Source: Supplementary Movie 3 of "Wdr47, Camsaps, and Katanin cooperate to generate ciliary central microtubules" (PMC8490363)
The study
The authors culture multiciliated ependymal cells from mouse brain and test what the protein Wdr47, the microtubule minus-end-binding Camsap proteins and the severing enzyme Katanin do in motile cilia.

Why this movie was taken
It tests whether extra Camsap changes ciliary motility in cells lacking Wdr47. All cells are Wdr47-/-. They were infected with lentivirus at days -1, 2 and 5 relative to serum starvation, which starts multicilia formation, and filmed live at day 10. Four panels, left to right: Centrin1-GFP (negative control), GFP-Camsap1, GFP-Camsap2, GFP-Camsap3. The first frame shown is a grey fluorescence image, apparently the GFP signal, marking which cells express the fusion protein; the later frames appear to be transmitted light of the same fields, where multicilia are seen without a marker. Cyan arrowheads point to expressing cells. Recorded at 140 frames per second (about 7 ms apart), played at 10; the printed clock ends at 693 ms. No scale bar is visible.

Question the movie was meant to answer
How do the cilia of the arrowed cells beat, in what pattern and direction, and does this differ between the four panels?

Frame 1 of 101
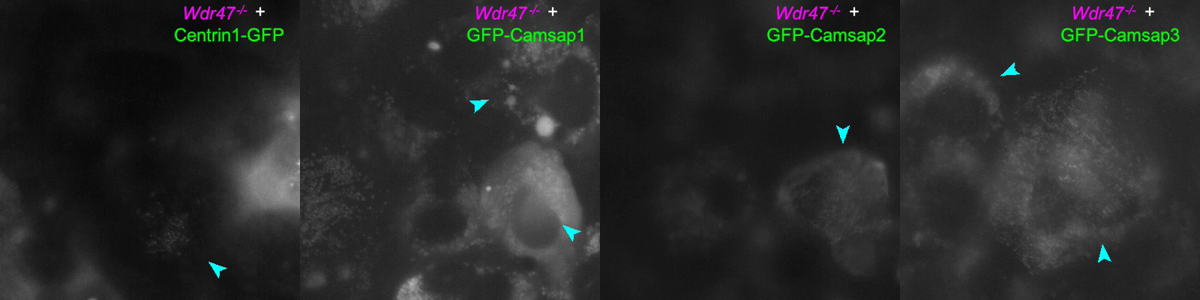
These are multiciliated ependymal cells, which in the brain ventricles carry dozens of motile cilia each and help move cerebrospinal fluid. Each cilium grows from a basal body and normally has nine outer doublets, whose dynein arms drive bending, around a central pair of microtubules that coordinates the dyneins into a planar back-and-forth stroke. The central pair does not grow from the basal body, so its minus ends need other factors. Camsaps bind and stabilise minus ends, Katanin severs microtubules, and Wdr47 is thought to act with them. In other cells, cilia lacking a central pair often rotate or stall. The experiment asks whether extra Camsap changes the beat when Wdr47 is absent.

For now the GFP signal only identifies the expressing cells. Centrin1-GFP forms a cluster of dots near its arrowhead, as expected of basal bodies. GFP-Camsap1 fills the cytoplasm of one arrowed cell around a dark area, probably the nucleus, and forms puncta beside the other arrowhead. GFP-Camsap2 is fainter and somewhat fibrous. GFP-Camsap3 makes fine specks and short streaks, possibly decorated microtubule ends or cilia, which this frame cannot separate. Expression is uneven between cells, and a single still says nothing yet about motility.

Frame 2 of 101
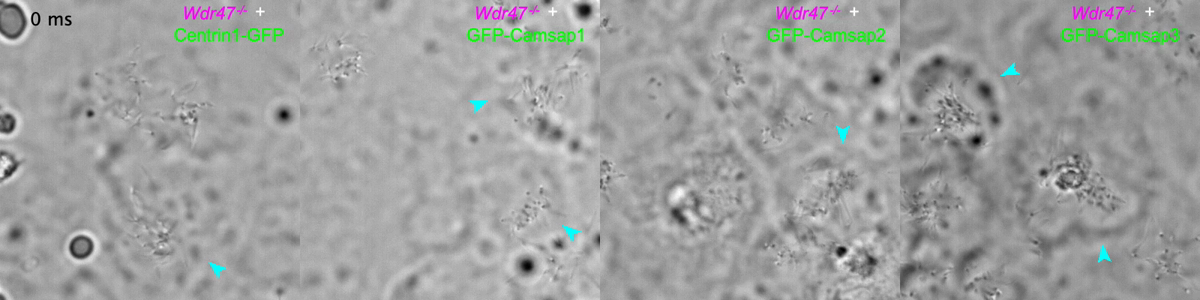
The Wdr47-/- cells have built multicilia, so losing Wdr47 has not prevented cilia from forming. The view has switched from GFP to transmitted light, and this is not a change in the cells. Each arrowed cell now shows a compact tuft of dots and short streaks, which are cilia seen nearly end-on or tilted. In the control, the tuft sits where Centrin1-GFP marked its cluster of dots, which supports reading those dots as basal bodies.

In the lower arrowed GFP-Camsap3 cell, the tuft is far smaller than the area covered by GFP specks and streaks. Most of that signal is therefore probably Camsap3 on cytoplasmic microtubules, although some brighter specks overlap the tuft and could be ciliary or basal. The ring-shaped body beside this tuft is unidentified and might obstruct nearby cilia.

The clock reads 0 ms, so this is the starting posture. Beat pattern and direction cannot yet be judged in any panel.

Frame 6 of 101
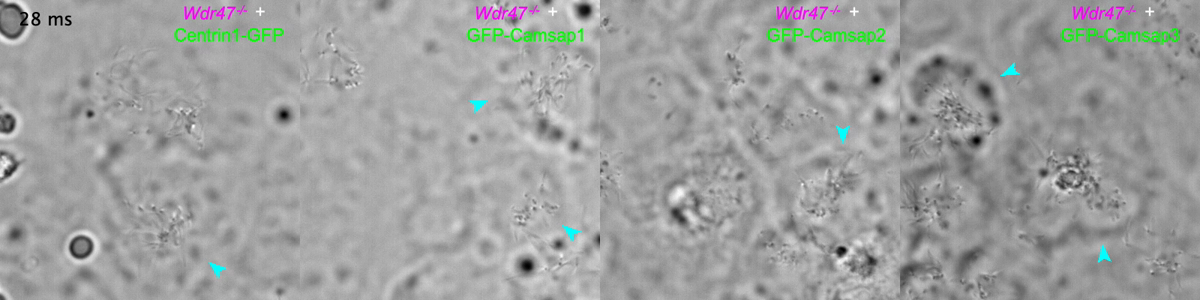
Ciliary dyneins are active without Wdr47: over these 28 ms, cilia change angle or curvature in every panel, while debris and cell outlines stay put, so the movement is not drift. In the arrowed Centrin1-GFP cell, the tuft rearranges every 7 ms, with slender shafts pointing in differing directions. Its unarrowed neighbours also move, some cilia bending into arcs that briefly enclose a ring and then flatten. This could be rotation, or bent cilia crossing one another.

The arrowed GFP-Camsap1 and GFP-Camsap2 tufts also change from dots to short streaks and back, as cilia tilt toward and away from the view axis. The upper GFP-Camsap3 tuft shifts more subtly, perhaps because its cilia are crowded or seen end-on.

Cultured ependymal cilia typically need tens of milliseconds or more per beat, so this may be only part of a cycle. Neither rotation versus planar beating nor a Camsap effect can yet be decided.

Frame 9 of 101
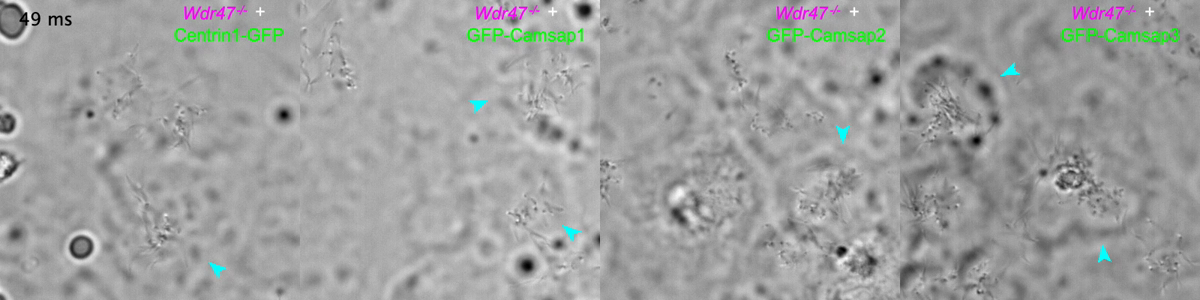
The control's cilia are sweeping through large angles without sharing one direction. In the arrowed Centrin1-GFP cell, a broad, compact tuft draws out between 28 and 49 ms as several shafts extend together toward the neighbouring multiciliated cell, while others stay foreshortened near their bases. In that neighbour, arched cilia give way to shafts pointing several ways at once around a cluster of dots. Dyneins are clearly bending these axonemes, but the cilia within one tuft are out of phase, poorly aligned, or rotating. A missing central pair could produce rotation, but following single tips around a closed path would be needed to show it.

The arrowed Camsap1 and Camsap2 tufts change less in outline, with short shafts reorienting in place. In the upper GFP-Camsap3 cell, many cilia now lie as roughly parallel shafts, so my suggestion that they were end-on no longer holds for much of this tuft. One shared posture is not yet a shared stroke, and no tuft has shown a clear repeat within 49 ms.

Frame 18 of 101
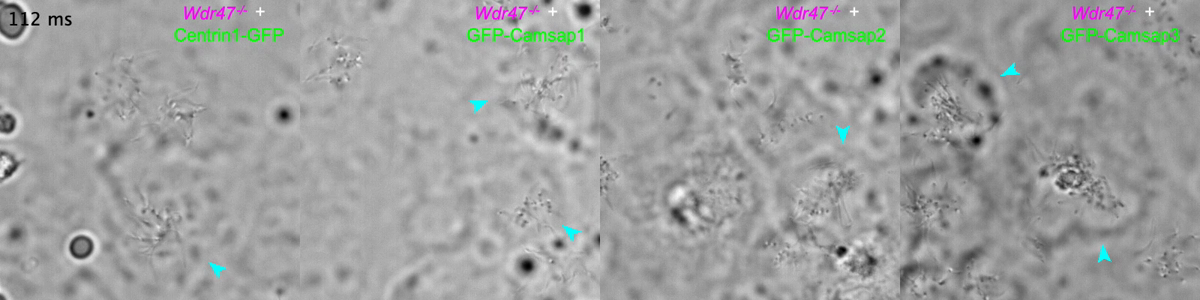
The control's cilia make a first clear repeat, so their dyneins cycle at about 20 Hz without Wdr47. In the arrowed Centrin1-GFP cell, the group that reached toward its neighbour at 49 ms shortens into dots by 63-70 ms, bends out again on its starting side at 84 ms and is drawn out by 98 ms, about 49 ms after the first reach. It stands as an upright, wavy shaft at 105 ms and is foreshortened again at 112 ms. In the unarrowed neighbours, cilia curve into open loops around 63-70 ms, broad arcs follow, and another loop appears near 105 ms. Tips travelling around a circle would look like this, so I lean towards rotation, though crossing cilia remain possible.

The upper Camsap3 shafts, parallel at 49 ms, shorten into a dotted cluster by 77 ms and are parallel again at 112 ms, a cycle of about 63 ms. In the arrowed Camsap2 cell, long thin shafts at one edge lie out at 56-63 ms, are withdrawn by 84-98 ms and return along the same line at 112 ms. That is about 56 ms per cycle and suggests an out-and-back stroke. The arrowed Camsap1 shafts reorient without one shared posture.

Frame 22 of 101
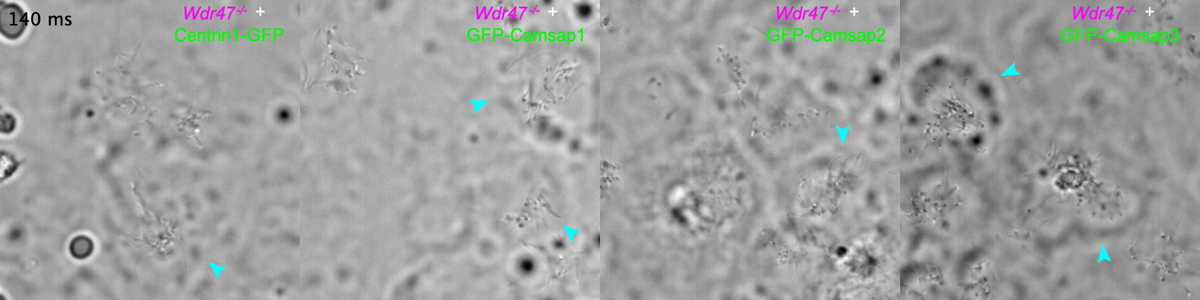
The control's cilia complete a loop, which is the first direct sign of rotation. In the arrowed Centrin1-GFP cell, the group's foreshortened shafts cross back near their bases over 112-119 ms, rise as a bend on the starting side at 126 ms and reach toward the neighbour again at 133-140 ms, about 49 ms after 84-91 ms. The outward and return paths lie on different sides, so a single back-and-forth line does not describe them; several cilia overlap, however, and no one tip is isolated. Cilia on the tuft's other side curl into hooks meanwhile, so the cell has no common phase. Rotation is clearer in an unarrowed cell beside the lower Camsap3 cell, with little GFP: by 140 ms the bend of one long cilium has travelled around a closed oval since the start of filming, clockwise as seen here, at about 7 Hz.

In the upper GFP-Camsap3 cell, the parallel shafts of 112-119 ms foreshorten almost together into a dotted cluster by 140 ms, so neighbouring cilia share a phase. In the arrowed Camsap2 cell, the long shafts of 119 ms withdraw while shafts at another edge extend by 133-140 ms, so these two groups are about half a cycle apart. The arrowed Camsap1 shafts reorient without one shared posture.

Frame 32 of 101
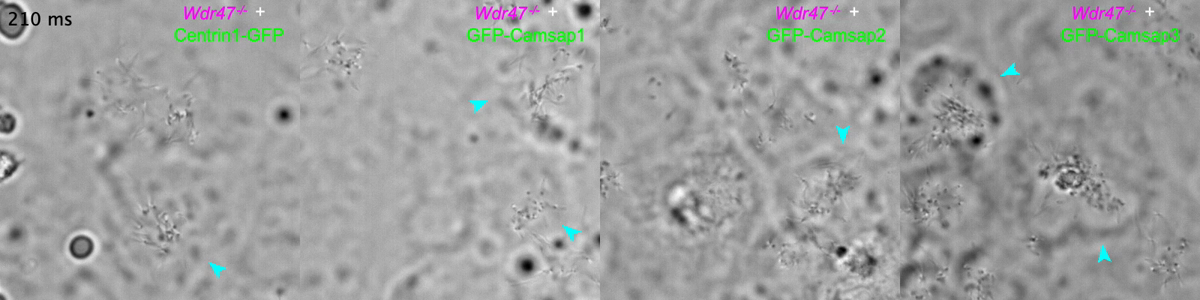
The Camsap3 cell's cilia now show a return, so they cycle together rather than merely sharing an orientation. In the upper arrowed GFP-Camsap3 tuft, the dotted cluster of 140 ms lengthens into near-parallel shafts by 161 ms, stays drawn out until about 182 ms and shortens again at 196-210 ms. Cluster and shafts each recur after about 63 ms, near 16 Hz, along roughly the same axis, which suits an in-phase, back-and-forth stroke, although cilia seen from above could hide some sideways motion. In the lower Camsap3 cell, the tuft is drawn out around 140-154 ms and dotted by 175-189 ms, a slower change.

The Centrin1-GFP group stands upright at 161 ms, foreshortens, reaches toward its neighbour again at 182-189 ms and splays by 210 ms, keeping its 49 ms rhythm. Its dyneins therefore cycle somewhat faster than those of the Camsap3 cell, and the clearer difference lies in phase and path. The arrowed Camsap2 shafts lie out again at 168-175 ms, about 56 ms after 112-119 ms, and then withdraw. The upper arrowed Camsap1 cilia also return to similar postures after about 84 ms, near 12 Hz, but not all in phase.

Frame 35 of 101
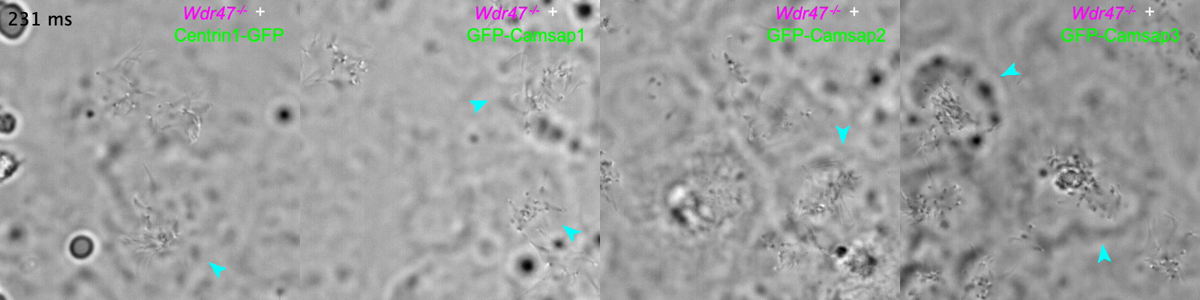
The control cell's cilia go on bending out of register with one another. In the arrowed Centrin1-GFP tuft, cilia along one edge swing outward over 217-231 ms and gather into flat shafts pointing sideways. The group facing the multiciliated neighbour is foreshortened into dots at 217-224 ms and bends out on its starting side again at 231 ms, about 49 ms after 182 ms, so this group keeps time while the rest of the tuft takes other phases. In the neighbour, hooked cilia become stacked arcs, which suits rotation but traces no closed path there.

The upper GFP-Camsap3 cilia lengthen from the compact posture of 210 ms and their common axis tilts by roughly 15-20 degrees by 224-231 ms. They tilt together, as expected for cilia at one point of a shared stroke. The upper arrowed Camsap1 tuft passes from elongated shafts into dots and arcs. In the arrowed Camsap2 cell, the long shafts at one edge lie out again at 224-231 ms, one 56 ms cycle after 168-175 ms and along the same line.

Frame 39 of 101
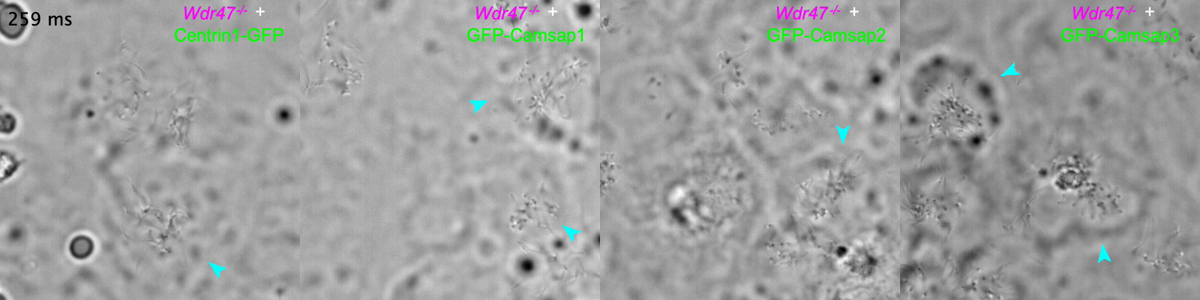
The control's cilia keep bending at different phases within one cell, as expected if each axoneme's dyneins run without a shared rhythm. In the arrowed Centrin1-GFP tuft, the flat shafts on one edge peak near 238 ms and break up by 252 ms, just as cilia on the opposite edge rise and curl into hooks. The group facing the neighbour carries its bend across from the starting side at 238-245 ms and stands as a long shaft at 252-259 ms, about 49 ms after its last upright posture near 203-210 ms. The neighbours' cilia pass through stacked, crossing and loop-like shapes, compatible with rotation.

The upper GFP-Camsap3 cilia stay near-parallel at 238 ms and gather into a shorter, dotted cluster by 259 ms, about 63 ms after the cluster of 196 ms, so their shared cycle is regular. The lower Camsap3 tuft is drawn out again at 238-245 ms, about 98 ms after 140-147 ms. The upper arrowed Camsap1 tuft draws out shafts and then splays. The long Camsap2 shafts withdraw by 245-252 ms, completing the return half of their stroke.

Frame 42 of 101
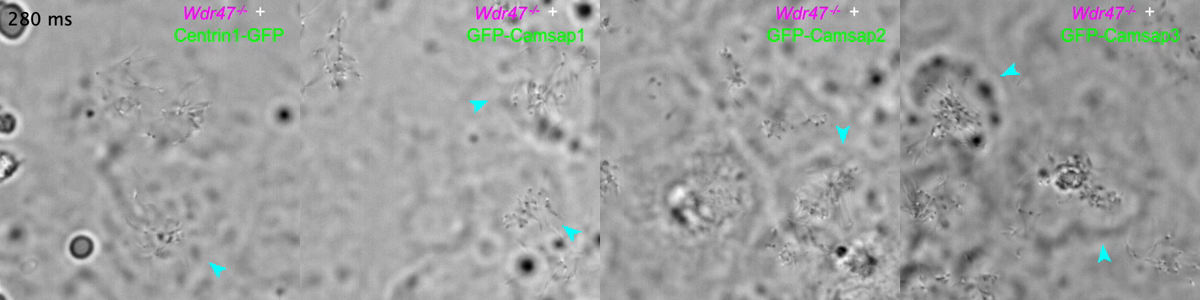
The control cells' cilia keep making wide, curved sweeps that are out of step within each cell, suggesting that their dyneins still bend axonemes strongly without a common stroke direction. In the arrowed Centrin1-GFP tuft, the shafts reaching toward the neighbour at 259 ms fade by 273 ms, leaving foreshortened dots near their bases, and a bend stands on the starting side again at 280 ms. The group thus comes round once more, while cilia on the far side curl into a rounded knot and then flatten. In the nearest neighbour, an upright bundle splays at 266 ms, and cilia along its edge form one long arc at 273 ms that breaks up by 280 ms. These shapes again favour rotation, although a ring or arc in one frame may be a bent or crossing cilium.

The upper GFP-Camsap3 cluster is compact at 266-273 ms and starts to lengthen by 280 ms, as its 63 ms cycle predicts. The lower Camsap3 tuft is dotted. The arrowed Camsap1 cilia reorient individually, and the long Camsap2 shafts lie out again at 280 ms, 56 ms after 224 ms.

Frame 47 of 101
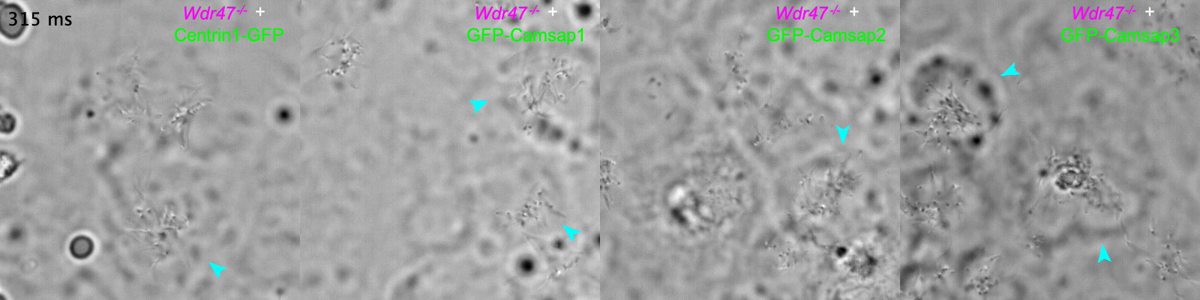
The control's cilia repeat their reach, but different groups within the cell still take it at different times. In the arrowed Centrin1-GFP tuft, a few curved shafts rise toward the neighbour at 280-287 ms, extend as long, slender shafts by 294-301 ms and fade by 315 ms. That upright posture comes about 49 ms after the one at 252 ms, so this group holds a rate near 20 Hz. As it withdraws, cilia beside it curl into a loop at 308 ms and others lie out sideways, so dynein bending is strong but not shared in phase or direction. In the neighbour, cilia round into a loop at 294 ms and then gather into a curved band by 315 ms; this suits rotation.

The upper GFP-Camsap3 cilia stay near-parallel from 287 ms and become shorter and spikier by 315 ms, the start of their usual return. The lower Camsap3 tuft becomes fainter and more drawn out from about 308 ms. The arrowed Camsap1 shafts reorient. In the Camsap2 cell, the long shafts of 280-287 ms withdraw and shafts at another edge extend by 308 ms, half a cycle later.

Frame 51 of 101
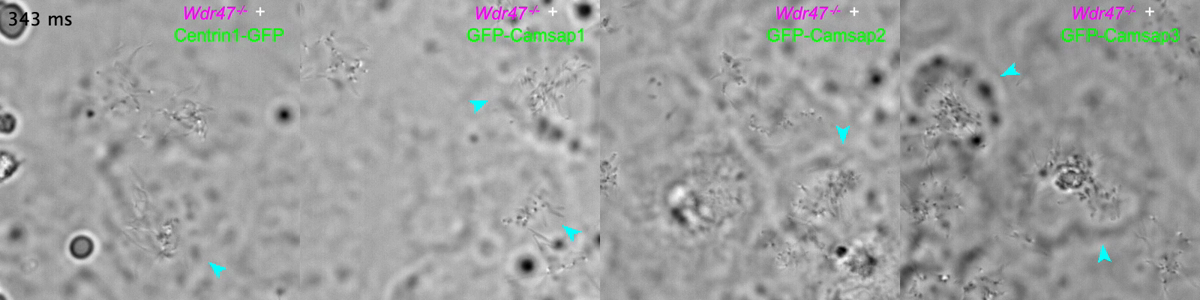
The control cell's cilia keep cycling in separately timed groups, as expected if dyneins bend each axoneme vigorously without a shared phase. In the arrowed Centrin1-GFP tuft, slender shafts begin rising toward the neighbour at 322 ms, carry a bend on the starting side at 329 ms and are long and spread by 343 ms. That is about 49 ms after the same stage at 294 ms, so the rate near 20 Hz holds. Meanwhile, cilia on the tuft's other side arch into an oval at 322 ms, then foreshorten into a dotted cluster from 329 ms. The oval lasts a single frame, so it shows strong curvature but not a tip's circular path. The neighbour's long curved arms at 315 ms also flatten sideways and then shorten into dots and hooks.

The upper GFP-Camsap3 cilia are compact at 322-336 ms and begin to lengthen by 343 ms, in step with their 63 ms cycle. Shafts in the upper arrowed Camsap1 tuft slant together briefly around 336 ms. The lower Camsap3 tuft is drawn out at 329-343 ms, about 98 ms after 238-245 ms. The long Camsap2 shafts lie out again at 336 ms, having withdrawn in between.

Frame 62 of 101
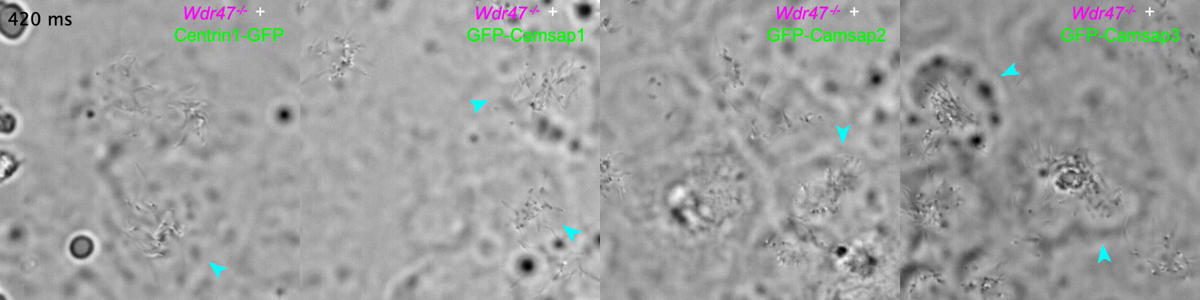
The control cell's cilia keep their phase offsets from one cycle to the next: they beat out of step with one another, but not erratically. In the arrowed Centrin1-GFP tuft, a long slender shaft with a curved base stands toward the neighbour at 357 ms. It fades by 371 ms as other cilia fan out, and a bend rises again on the starting side at 385-392 ms. The long shaft returns by 406 ms, with the rest of the tuft in a similar arrangement, and another fan follows by 420 ms. This cycle again takes about 49 ms, near 20 Hz. The shaft leaves on one side and re-enters on the other, as a rotating group would, though single tips are not separated.

The upper GFP-Camsap3 cilia move together from slanting shafts to a denser cluster at 392 ms and back to near-parallel shafts by 420 ms, 63 ms after 357 ms. In the Camsap1 panel, an unarrowed tuft stretches and then compacts, while the upper arrowed cilia fan out around 385 ms. The long Camsap2 shafts are withdrawn at 364-378 ms, when those at another edge are out, and lie out again at 392-399 ms, keeping their 56 ms cycle.

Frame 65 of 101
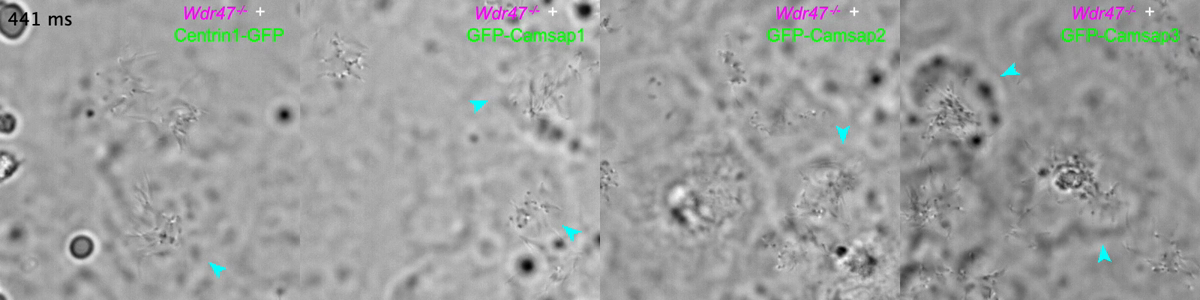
The control cell's cilia go on bending strongly in separately timed groups. In the arrowed Centrin1-GFP tuft, one cilium, or a few overlapping ones, arches into a smooth bow at 427-434 ms while cilia on the far side foreshorten into dots. The group facing the neighbour rises on its starting side over the same frames, and by 441 ms several slender shafts gather toward the neighbour, on course for the next upright posture of the 49 ms cycle. The bow shows curvature rather than a tip's path.

The upper GFP-Camsap3 cilia stay near-parallel until 434 ms, then shorten into a denser, dotted cluster by 441 ms, again shifting largely together. The upper arrowed Camsap1 shafts also lengthen and slant together at 427-434 ms before spreading, which weakens alignment as a Camsap3-specific effect. In the Camsap2 cell, shafts at one edge are out at 427 ms while the long shafts at the other are withdrawn, and these begin to reappear at 441 ms, so alternate groups still stroke half a cycle apart.

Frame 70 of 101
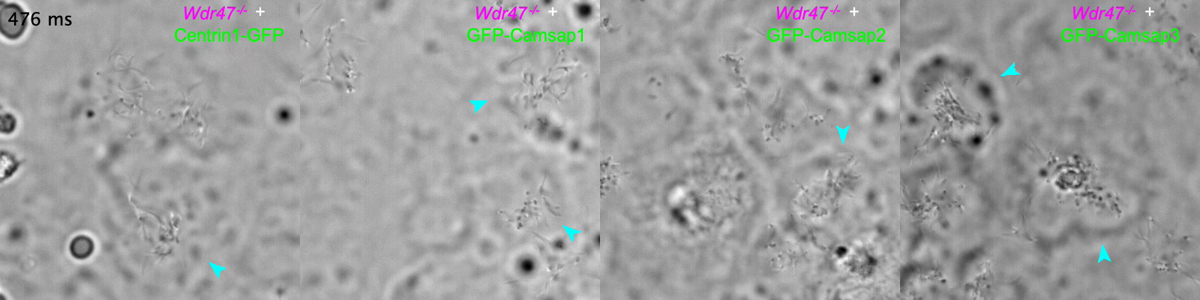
The control cell's cilia complete another cycle, with different groups again taking opposite phases. In the arrowed Centrin1-GFP tuft, the shafts reaching toward the neighbour narrow to an upright shaft at 448 ms and foreshorten by 462 ms, while cilia along another edge lie out sideways as a fan until 455 ms and then pull into a radiating cluster. From 462 ms a bend rises on the group's starting side, ending as a kinked shaft at 476 ms, one 49 ms cycle after the same stage at 427 ms. The bend moves up one side of the path and the shaft comes down the other, so this looks like part of a loop. It could also include a dynein-driven bend travelling tipward, which overlapping cilia prevent me from separating.

The upper GFP-Camsap3 cluster is compact at 455-462 ms and draws out into slanting shafts by 476 ms, 63 ms after 413 ms, again largely together. Some arrowed Camsap1 cilia extend slender shafts. The long Camsap2 shafts lie out at 448-455 ms and are withdrawn by 469-476 ms, as the shafts at another edge extend.

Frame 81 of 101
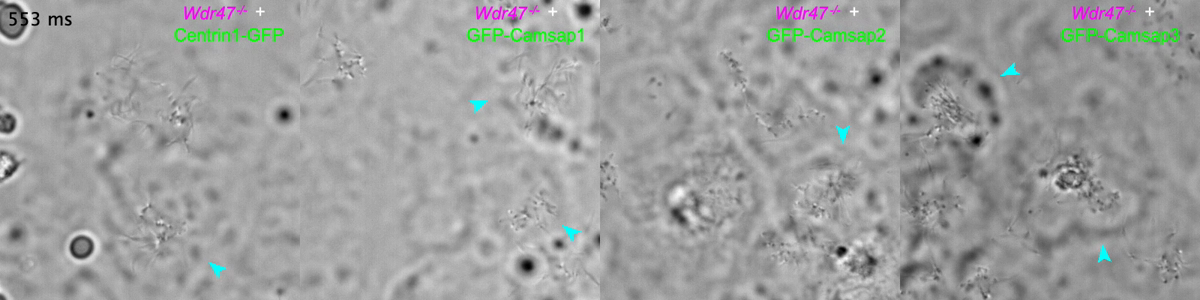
The control's cilia go round a complete loop, so this group is rotating rather than beating back and forth. In the arrowed Centrin1-GFP tuft, the kinked shaft of 476 ms straightens as it swings across toward the nearer neighbour and stands upright by 497-504 ms. At 504-511 ms its foreshortened base and shaft show as dark spots moving back toward the starting side, and by 518-525 ms they rise there as a bend again. The outward sweep and the return thus take opposite sides of one path, clockwise as seen here, in about 49 ms. Several cilia overlap, so this is a group's path and not one tip's. Other cilia lie out sideways meanwhile, still out of phase.

The upper GFP-Camsap3 shafts shorten into a compact cluster at 511-525 ms and slant together again at 539-546 ms, 63 ms after 476-483 ms. The lower arrowed Camsap1 cilia foreshorten into dots. The long Camsap2 shafts lie out at 504-518 ms, withdraw by 532-546 ms and return along the same line at 553 ms. The Camsap2 and Camsap3 cells therefore show repeated two-way strokes that this control group does not.

